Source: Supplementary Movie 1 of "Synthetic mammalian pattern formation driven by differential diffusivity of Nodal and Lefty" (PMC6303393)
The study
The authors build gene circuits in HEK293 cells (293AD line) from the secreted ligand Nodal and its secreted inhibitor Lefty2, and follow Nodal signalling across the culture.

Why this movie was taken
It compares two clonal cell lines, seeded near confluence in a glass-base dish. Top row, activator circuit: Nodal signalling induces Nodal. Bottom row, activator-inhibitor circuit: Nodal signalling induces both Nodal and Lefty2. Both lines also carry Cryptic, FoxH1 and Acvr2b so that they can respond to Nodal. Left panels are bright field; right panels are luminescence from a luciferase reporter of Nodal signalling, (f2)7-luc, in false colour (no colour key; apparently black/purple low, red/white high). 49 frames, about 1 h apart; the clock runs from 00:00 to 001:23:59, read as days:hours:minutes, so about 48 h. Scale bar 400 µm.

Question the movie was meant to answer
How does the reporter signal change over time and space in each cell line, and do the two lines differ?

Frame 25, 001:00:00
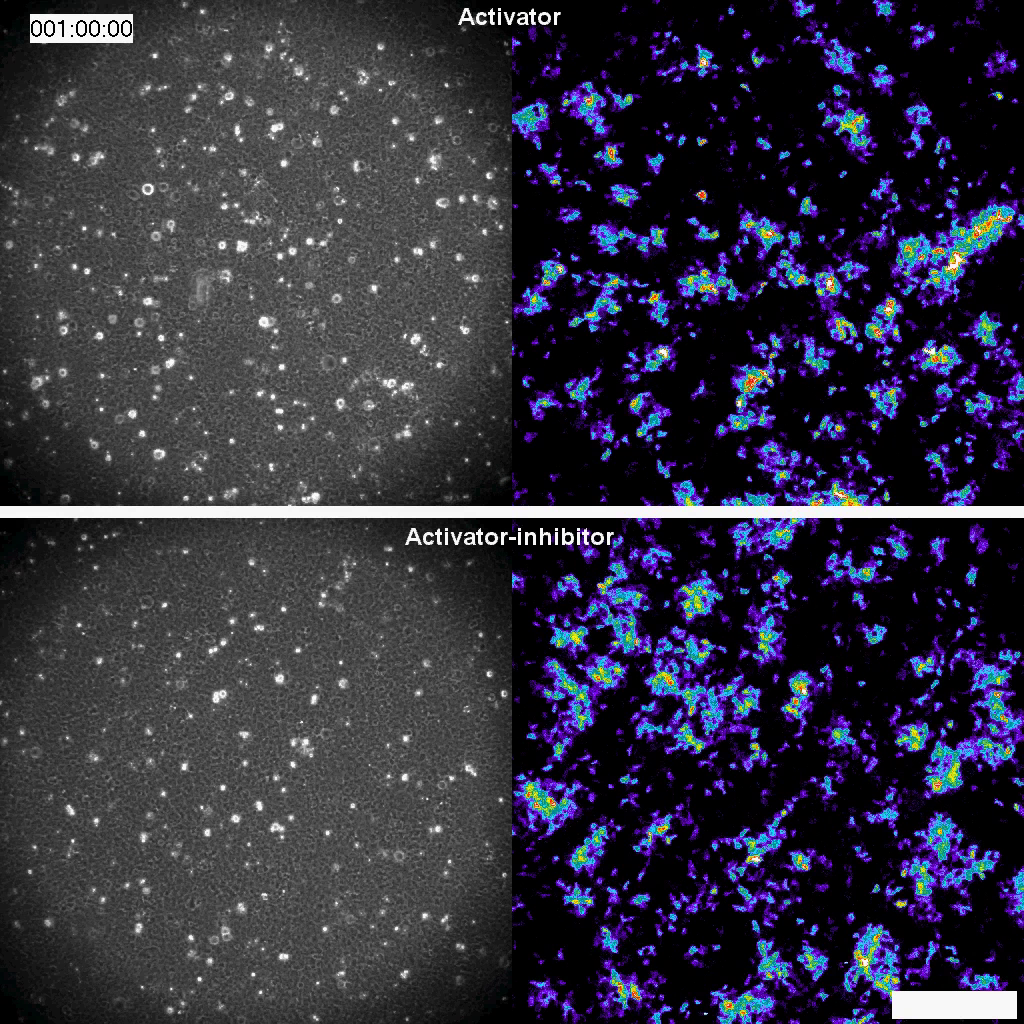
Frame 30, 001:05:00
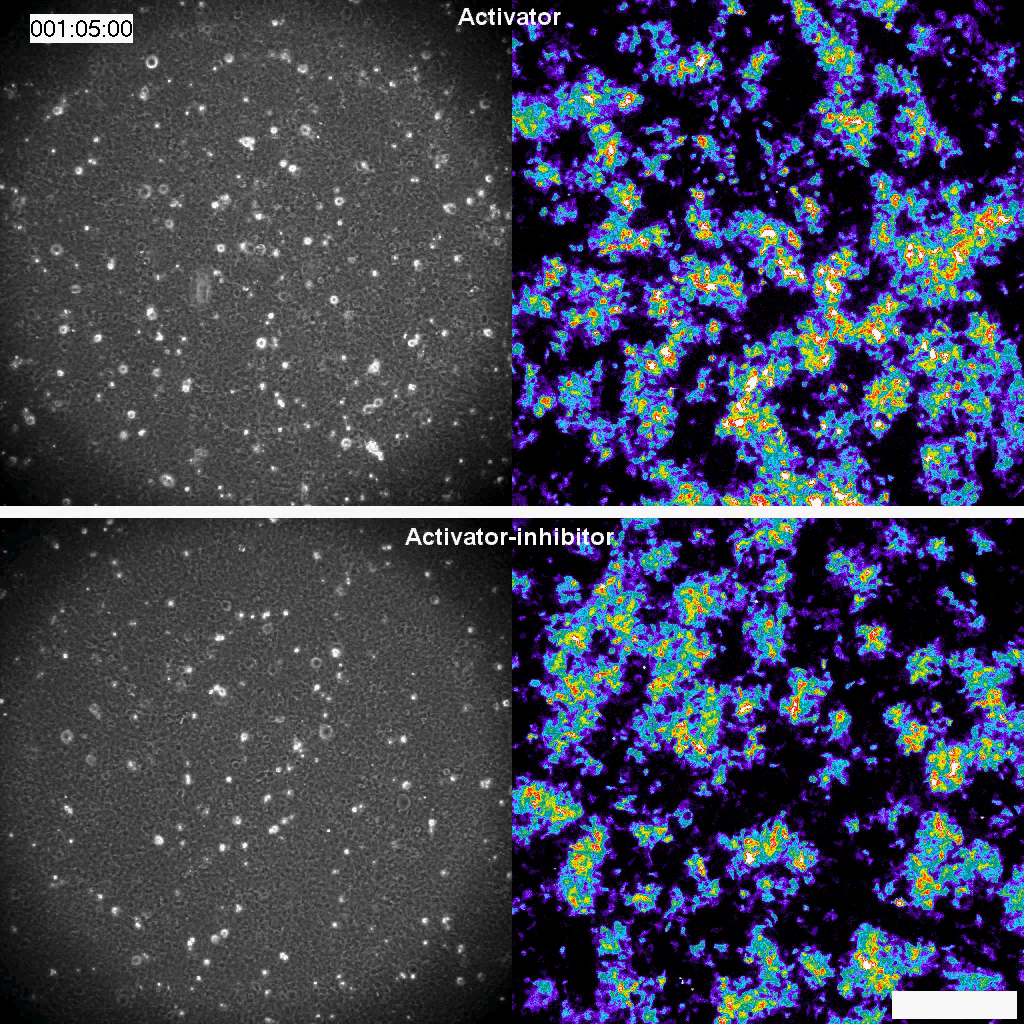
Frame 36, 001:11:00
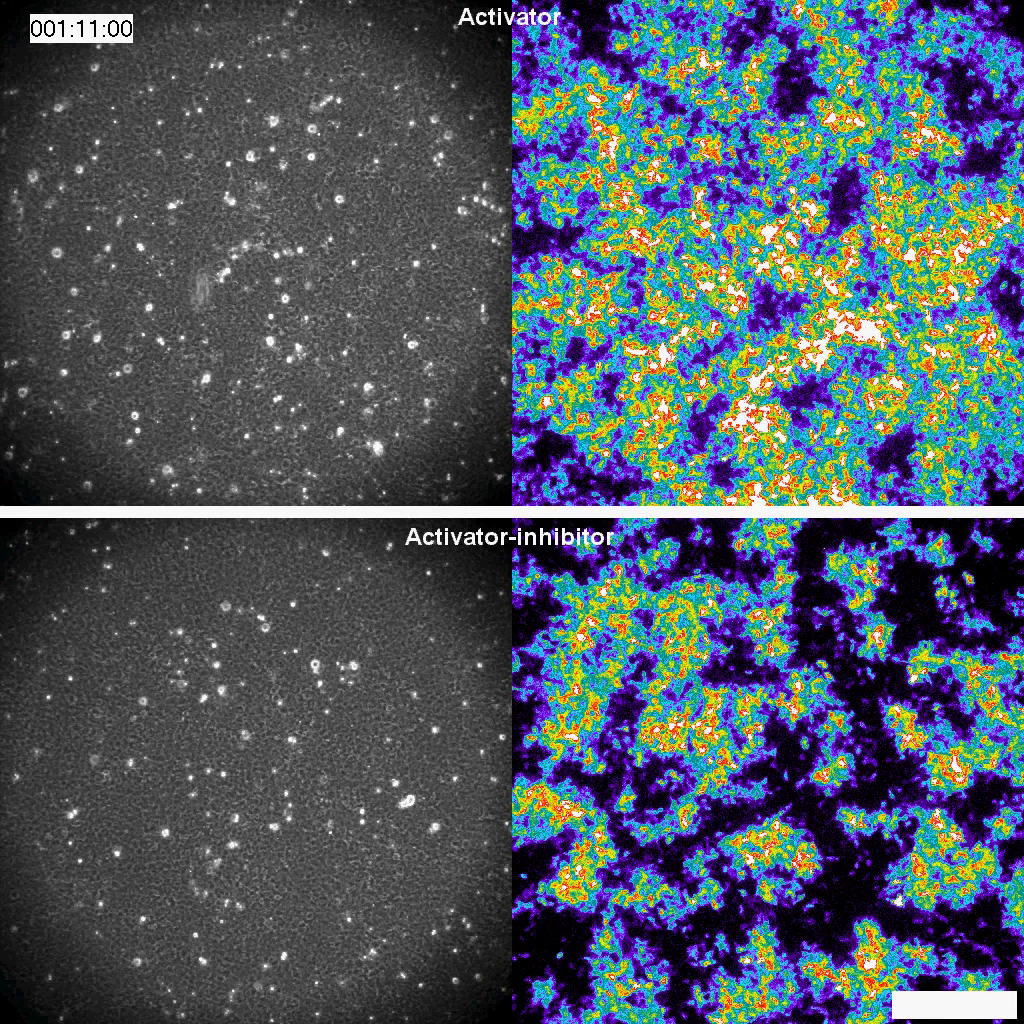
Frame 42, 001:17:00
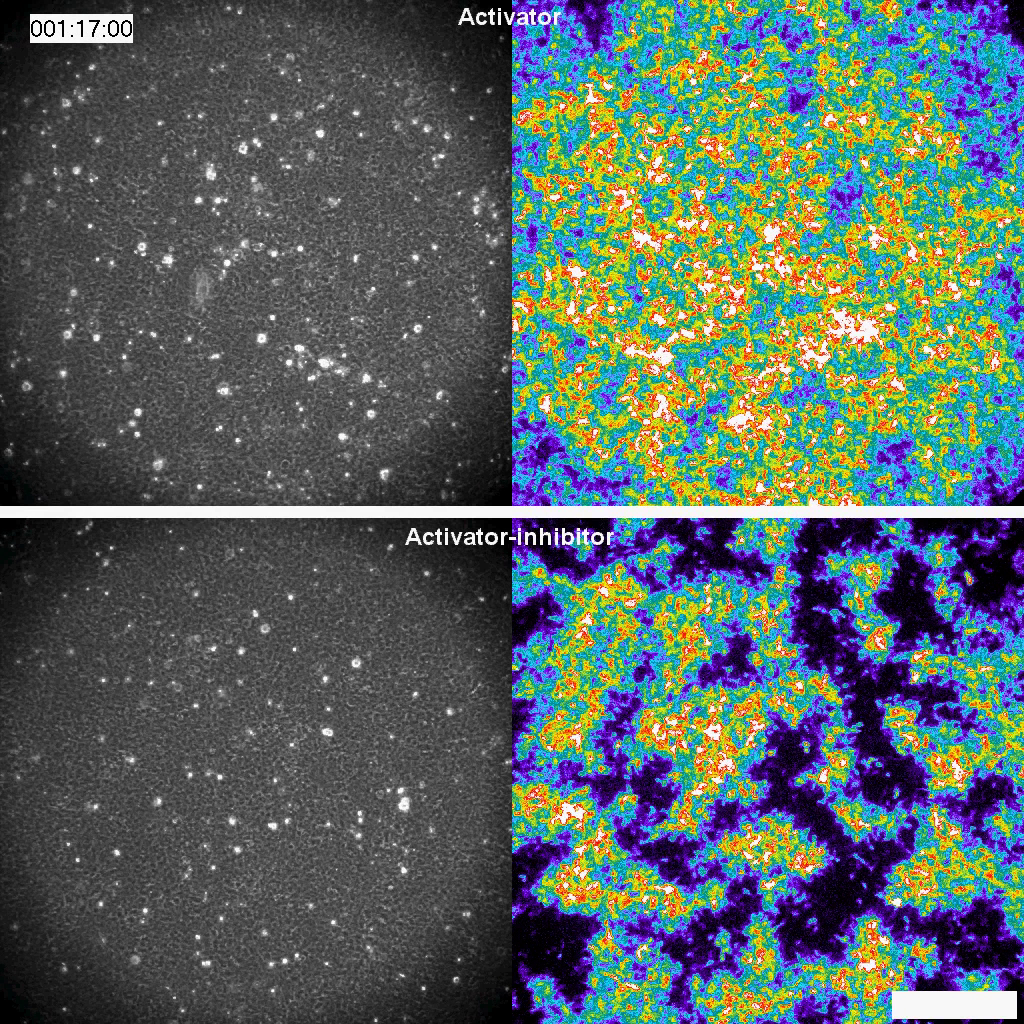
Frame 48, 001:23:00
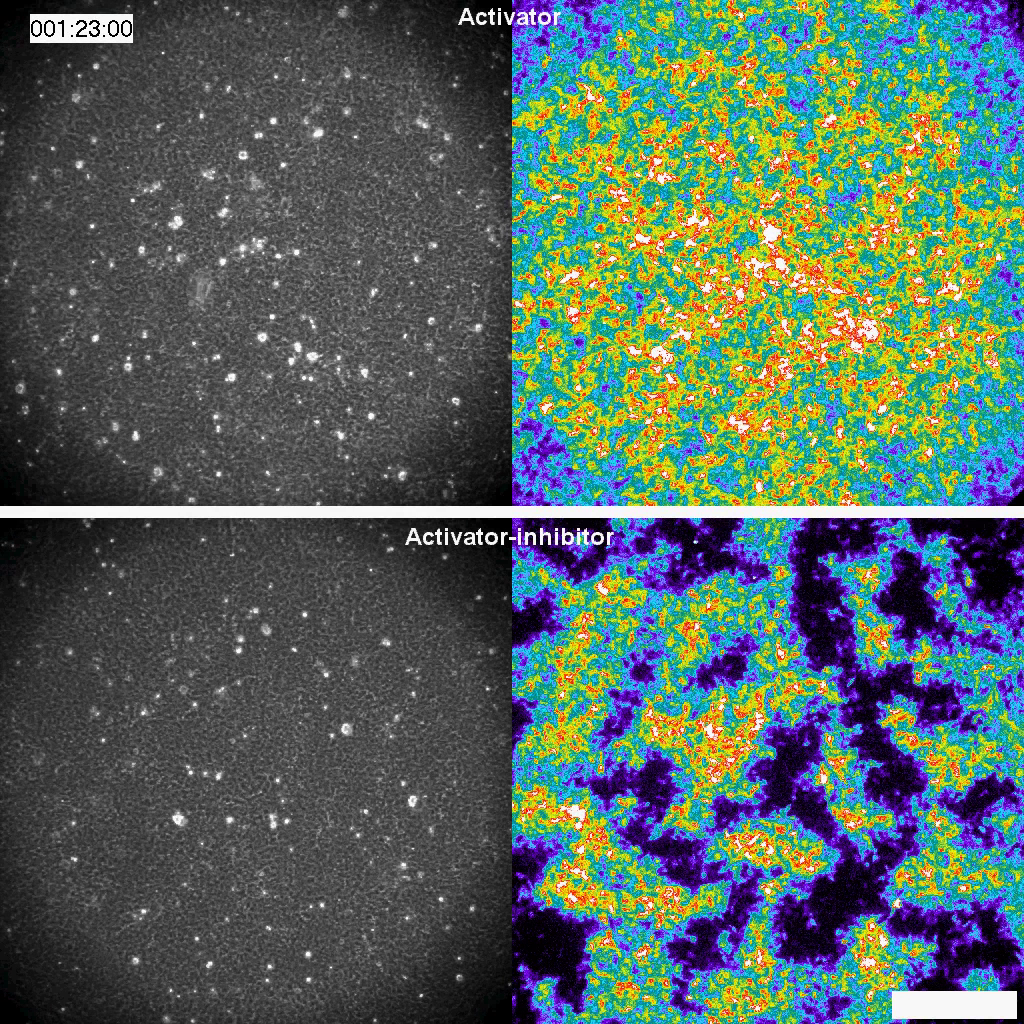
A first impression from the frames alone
Patches enlarge and merge, but the wide corridors gain no new foci: pinned domains rather than inserted Turing spots. Seen: the patch layout at 24 h still predicts the layout at 48 h. Existing patches thicken and join, so separate domains become fewer, and I see no new strong patch founded in the middle of a wide corridor. Established: a Turing system can insert peaks or hold a preferred spacing, whereas a bistable relay with spreading inhibitor can form localised domains whose edges slow or stop. Inference: Lefty2 may be pinning the edges of domains seeded by chance, so the final spacing records early founders rather than an intrinsic wavelength. A slower relay in this clone is the main alternative.

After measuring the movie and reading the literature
New signal patches become rarer between established ones
In one film of cells making the Nodal activator and its inhibitor Lefty, early signalling patches spread, merge and slow while fewer new patches start in the dark gaps than in cells without the inhibitor; the authors already interpret the pattern as patches halted by the inhibitor.

What is untested comes first. Lefty2 is not imaged in this movie, there is one field per cell line, and no inhibitor was removed. A test for fewer new foci close to established patches found no clear distance effect. The cause below is therefore inferred, with support from the paper's own experiments.

Nodal switches on its own production in neighbouring cells, so signal spreads from chance founders. The lower sheet also makes Lefty2, a farther-ranging inhibitor. The reader saw patches merge while wide corridors gained no new foci, and inferred pinned domains rather than inserted Turing spots.

Merging and edge slowing are real: domains fall from 64 to 5 between frames 25 and 49, and edge advance drops from 4.7 to 1.3 um/h by frame 40, though it then rebounds with a brightness flicker. The 24 h layout predicts the 48 h layout (0.56), but the activator sheet shows this too (0.41).

The claim of no new foci is wrong as stated. At the lower threshold 26 were founded in frames 25-30, and 9 were strong by frame 43. For frames 31-34 the answer depends on threshold: 0 of 5 or 6 of 9. From frame 35, 0 of 4 matured at either threshold, with little time left to watch.

What survives is a rate. Per unit of dark area, founding at frames 28-36 is 0.32-0.50 of the activator's in four settings, after being equal or higher at frames 19-24. Weak synthetic foci were detected 156 times in 200, so late scarcity is not blindness. Small domains also fade more often: within 6 h of frame 28, when both sheets are 38% positive, 10 of 41 against 1 of 47. Earlier, activator domains fade as well (12 of 56 at frame 19), so fading is not unique to the inhibitor line. Cell movement explains about half the losses. Corridors are not visibly cell-poor.

The interpretation is largely the authors' own: a 'solitary' pattern whose domains are stopped by long-range inhibition. Changing Lefty2 or Nodal dose shifts the dark area (Fig 3n), and the starting mix changes the pattern (Supp Fig 9). They also report a weak 400 um period and do not exclude Turing. The two sparsest mixes look alike by eye, so spacing as a record of founder density is not established. Strict pinning is not shown.

Their review file shows transient signal in regions ending low, called rather rare. The counts here extend that in one movie; I found no published equivalent in the searches made. Recounting in the raw replicate movies is the needed test.

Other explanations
1. Slower relay in this clone without effective inhibition, about 10%. For: slower edges; weaker rise could let noise look like fading, since the activator also fades (12/56) when dim. Against: AI was ahead at f25 (positive fraction 0.25 vs 0.195) and its founding rate falls while the activator's does not; at equal positive fraction 0.38 (f28), 6 h fading is 10/41 vs 1/47.
2. Turing pattern, irregular on a finite field, about 15%. For: second correlation peak, n=4. Against: dependence on starting mix. Authors leave it open.
3. Luciferin or medium loss, about 5% as main cause. For: AI dims at f47-49. Against: founding is already low at f31-36 while core signal rises.
4. Movement or death of small foci: a partial cause; movement-tolerant scoring halves the f28 loss, 10 to 5 of 41.
5. Cell-poor or unresponsive corridors: texture is equal, so cell-poor is unlikely; unresponsive cells are not tested, though the line is clonal. Areas that stay dark are also a selected set.
6. Display threshold: signal below 3,000 is black. Rate falls at both thresholds, but the fate of f31-34 foci depends on threshold (0/5 vs 6/9).

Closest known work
PMC6303393 (opened; source, nearest): same mechanism, same alternatives, seeding-ratio test, transient corridor signal in the review file. Left as new: only counts of founding and fading in this one movie.
PMC8789905 (opened in part): Nodal relay in human gastruloids, with Lefty delaying the wave; the passages read describe timing, not static islands.
PMC3461022 (opened in part): theory of spreading, retreating and pinned fronts in bistable networks; no inhibitor, no cells.
PMC5720593 (search abstract only): zebrafish lefty feedback; different question.

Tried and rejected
'No focus founded after 30 h becomes strong': dropped, since 6/9 at threshold 0.2 (f31-34) did. 'Fading only in the inhibitor line': dropped, since activator domains fade too while dim (12/56 at f19); the f40 zero was helped by its filling field. Layout memory as evidence of pinning: rejected, activator has it (0.41). Founding rate by distance from domains: no clear trend. Size or crowding as predictors of fading: no consistent effect. Transient rise and fall of mean corridor signal: not seen; it rises slowly overall. Endpoint f49 replaced by f40/f43 because of flicker and dimming. First birth tally replaced by one that remembers all earlier domains.

